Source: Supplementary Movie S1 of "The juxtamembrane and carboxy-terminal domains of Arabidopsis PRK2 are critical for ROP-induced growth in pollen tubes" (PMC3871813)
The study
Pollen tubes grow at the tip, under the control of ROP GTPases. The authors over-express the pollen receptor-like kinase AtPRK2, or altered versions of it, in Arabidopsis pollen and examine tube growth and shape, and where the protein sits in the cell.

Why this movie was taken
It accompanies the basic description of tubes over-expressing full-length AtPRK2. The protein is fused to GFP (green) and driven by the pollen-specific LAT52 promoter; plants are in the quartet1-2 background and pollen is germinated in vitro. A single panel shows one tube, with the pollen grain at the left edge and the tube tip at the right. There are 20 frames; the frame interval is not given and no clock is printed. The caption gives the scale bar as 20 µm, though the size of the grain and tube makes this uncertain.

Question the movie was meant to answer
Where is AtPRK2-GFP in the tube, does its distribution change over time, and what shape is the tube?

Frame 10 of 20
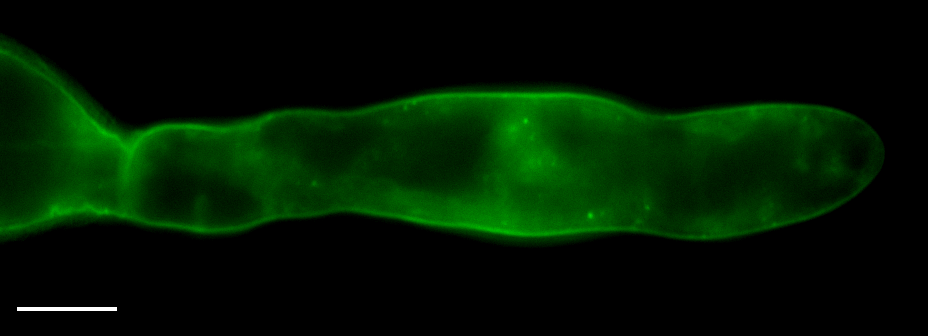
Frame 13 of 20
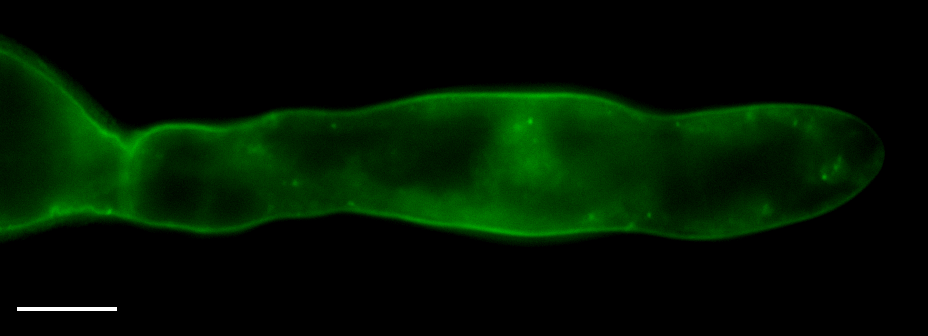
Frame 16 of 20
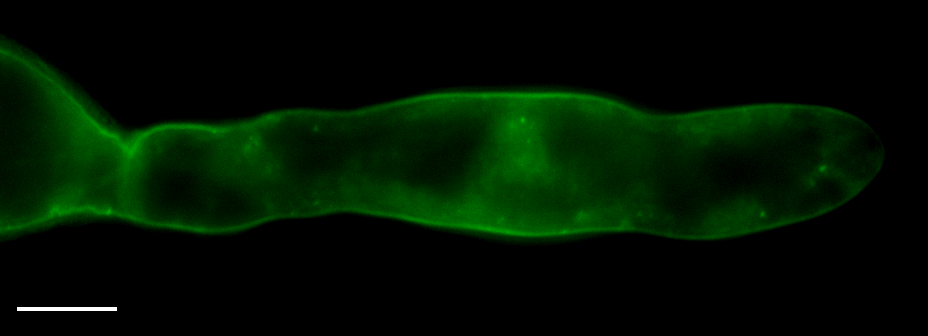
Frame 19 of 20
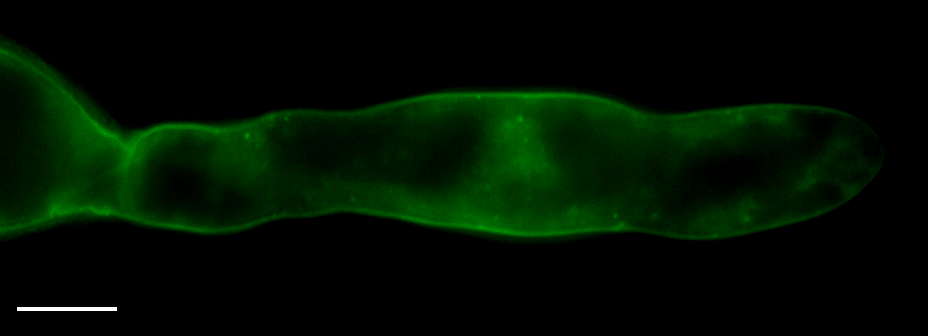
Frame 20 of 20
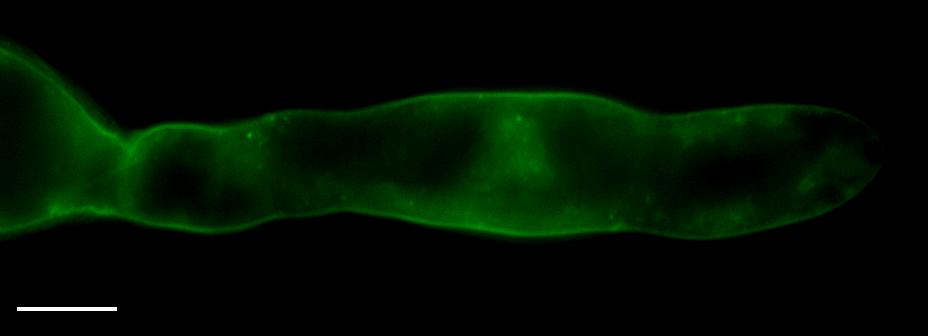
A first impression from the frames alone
AtPRK2-GFP nearly disappears from the apical membrane while the shank stays labelled. Seen: the apical outline starts weaker than the shank, fades faster, and is almost gone by frame 20, while both flanks remain continuous. Known: the receptor is expected to act where apical ROP signalling organises growth, so an apex losing receptor in a tube that does not extend is the reverse of the expected pattern. Inference: net endocytosis, failed exocytic delivery, or loss of receptor-bearing cytoplasm next to the membrane. If receptor is really leaving, apical receptor may depend on continuing secretion, while the shank pool is long-lived. Uneven bleaching, tip tilt and background subtraction of a dim signal remain alternatives.

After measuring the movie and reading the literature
Apical receptor fading fits bleaching plus subtracted background
In this one pollen tube the tip outline really does go almost black, but a dim edge would do that when the whole cell bleaches evenly in a background-subtracted movie, and dark vacuole-like bodies arriving at the tip remove the glow behind it, so receptor leaving the tip membrane is not shown.

A pollen tube grows by adding membrane at its tip, so a growth receptor draining from the tip while staying on the sides would matter. In this one tube the tip outline does go nearly black: it keeps 9% of its frame-1 brightness by frame 20, the shank membrane 52%. That is seen. Its cause is untested: there is no known black level, neutral membrane marker, z-series or second tube, and the other movie is a z-stack of a mutant form.

Three facts weaken the biological reading. First, the apex is dim from the start, 0.34 of the shank. The paper plots this: apical about 1.2, lateral 2.6, in 50-60 tubes (Fig. 4F). It is the construct's baseline, not a reversal.

Second, the background is clipped to zero. Even bleaching then drives dim structures to black first, as it does in the grain, where pixels starting at 40-50 end at 13 and those at 140-180 end at 89. A line fitted only to shank membrane contains the apex in 17 of 19 frames; two frames fall below, and frame 20 is inside. Bleaching without an offset would have left 27 grey levels instead of 4.5. The line is extrapolated, and in a held-out test on dim shank blocks it erred by up to 18 levels, so it shows sufficiency, not proof.

Third, local departures follow the interior behind the edge: correlation 0.78 after removing position and frame means, exceeded by 0 of 203 shifts. A dark body reaches the upper apex around frames 13-16 and the very tip darkens in frames 19-20; the outline drops there and then. Blur couples edge and interior, so membrane and cytoplasm cannot be separated. That the bodies are vacuoles is inferred; the paper marks vacuoles in such tubes (Fig. 2E).

Against me: edge curvature, insensitive to a constant offset, falls more at the apex (0.51) than on flanks (0.70) or shank (0.80), and the apex loses about 11 levels relative to the shank line between frames 14 and 20. Cruder fits put it 5-12 levels below the line at the end. Clipping and darker cytoplasm would produce both, but a small true loss or a tip tilt is not excluded.

The paper discusses endocytic control of apical AtPRK2 and shows a BFA still (Fig. S3C); I found no time course. SYP124 in tobacco spreads to the apex when tubes slow or stop, the opposite direction. The fading is real on screen and has an ordinary sufficient cause.

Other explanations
1. Net endocytosis or failed delivery, receptor truly leaving the apical membrane (about 10%). For: edge curvature, unchanged by a constant offset, falls more at the apex (frames 13-20 over 1-6: 0.51, flanks 0.70, shank 0.80; 1.96 to 0.39 by frame 20), and the apex residual falls about 11 levels from frame 14 to 20. Against: curvature there is mainly the cytoplasm-to-outside edge and drops with clipping and dark cytoplasm; absolute level stays within the shank line. Needed test: neutral membrane marker; cannot be run.
2. Tip tilt or small focus change (about 10%). For: single plane, rounded tip, interior darkens together with the edge. Against: outline and xy position fixed to 0.25 px. Needed test: z-stack; cannot be run.
3. Faster bleaching at the apex from uneven illumination (about 5%). No illumination map. Against: apical loss is patchy and timed with dark bodies.
Proportional uniform bleaching with no offset is rejected (predicts 26.8, observed 4.5).

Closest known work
Nearest: PMC3871813 (source, opened): same protein; apex already weaker than flanks (Fig. 4F), endocytosis proposed as limiting apical receptor (Fig. 3H), BFA still (Fig. S3C). Differs in giving no time course. What would be left as new is only a selective apical loss over time in a stopped tube, which is not shown here.
PMC3095309 (opened, passages): GFP-SYP124 sits mostly on the flanks near the tip of growing tobacco tubes and spreads to the extreme apex when growth slows or stops; direction opposite to the one proposed, different protein.
PMC6158268 (opened, passages): ANXUR tip localization needs PICALM5 adaptors while PRK6 does not; receptor-specific recycling, not loss from a stopped tip.
PMC4213151 (LePRK1 over-expression): tried, not in the open collection. PMC5293803, PMC4844360, PMC13197204: openings only.

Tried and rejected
Drift: none above 0.25 px. Joint exponential-plus-offset fit: offset and rate not separable (offsets -16 to 101 by region), not used. First excess measurement capped the ridge at 6 px and was wrong on the shank (negative excess), so the shank rows and bootstrap of a check and the placebo-bin test of a check are not relied on; replaced by a curvature-located ridge. A check's bootstrap, for the record, put frame 20 below its interval (3.9 against 7.4-11.7) and frames 13, 15 and 18 above. Adding back 10-60 grey levels raises the frame-20 apex/shank ratio from 0.14 to 0.36-0.72, illustrative only. S2 as a control: wrong kind of data.

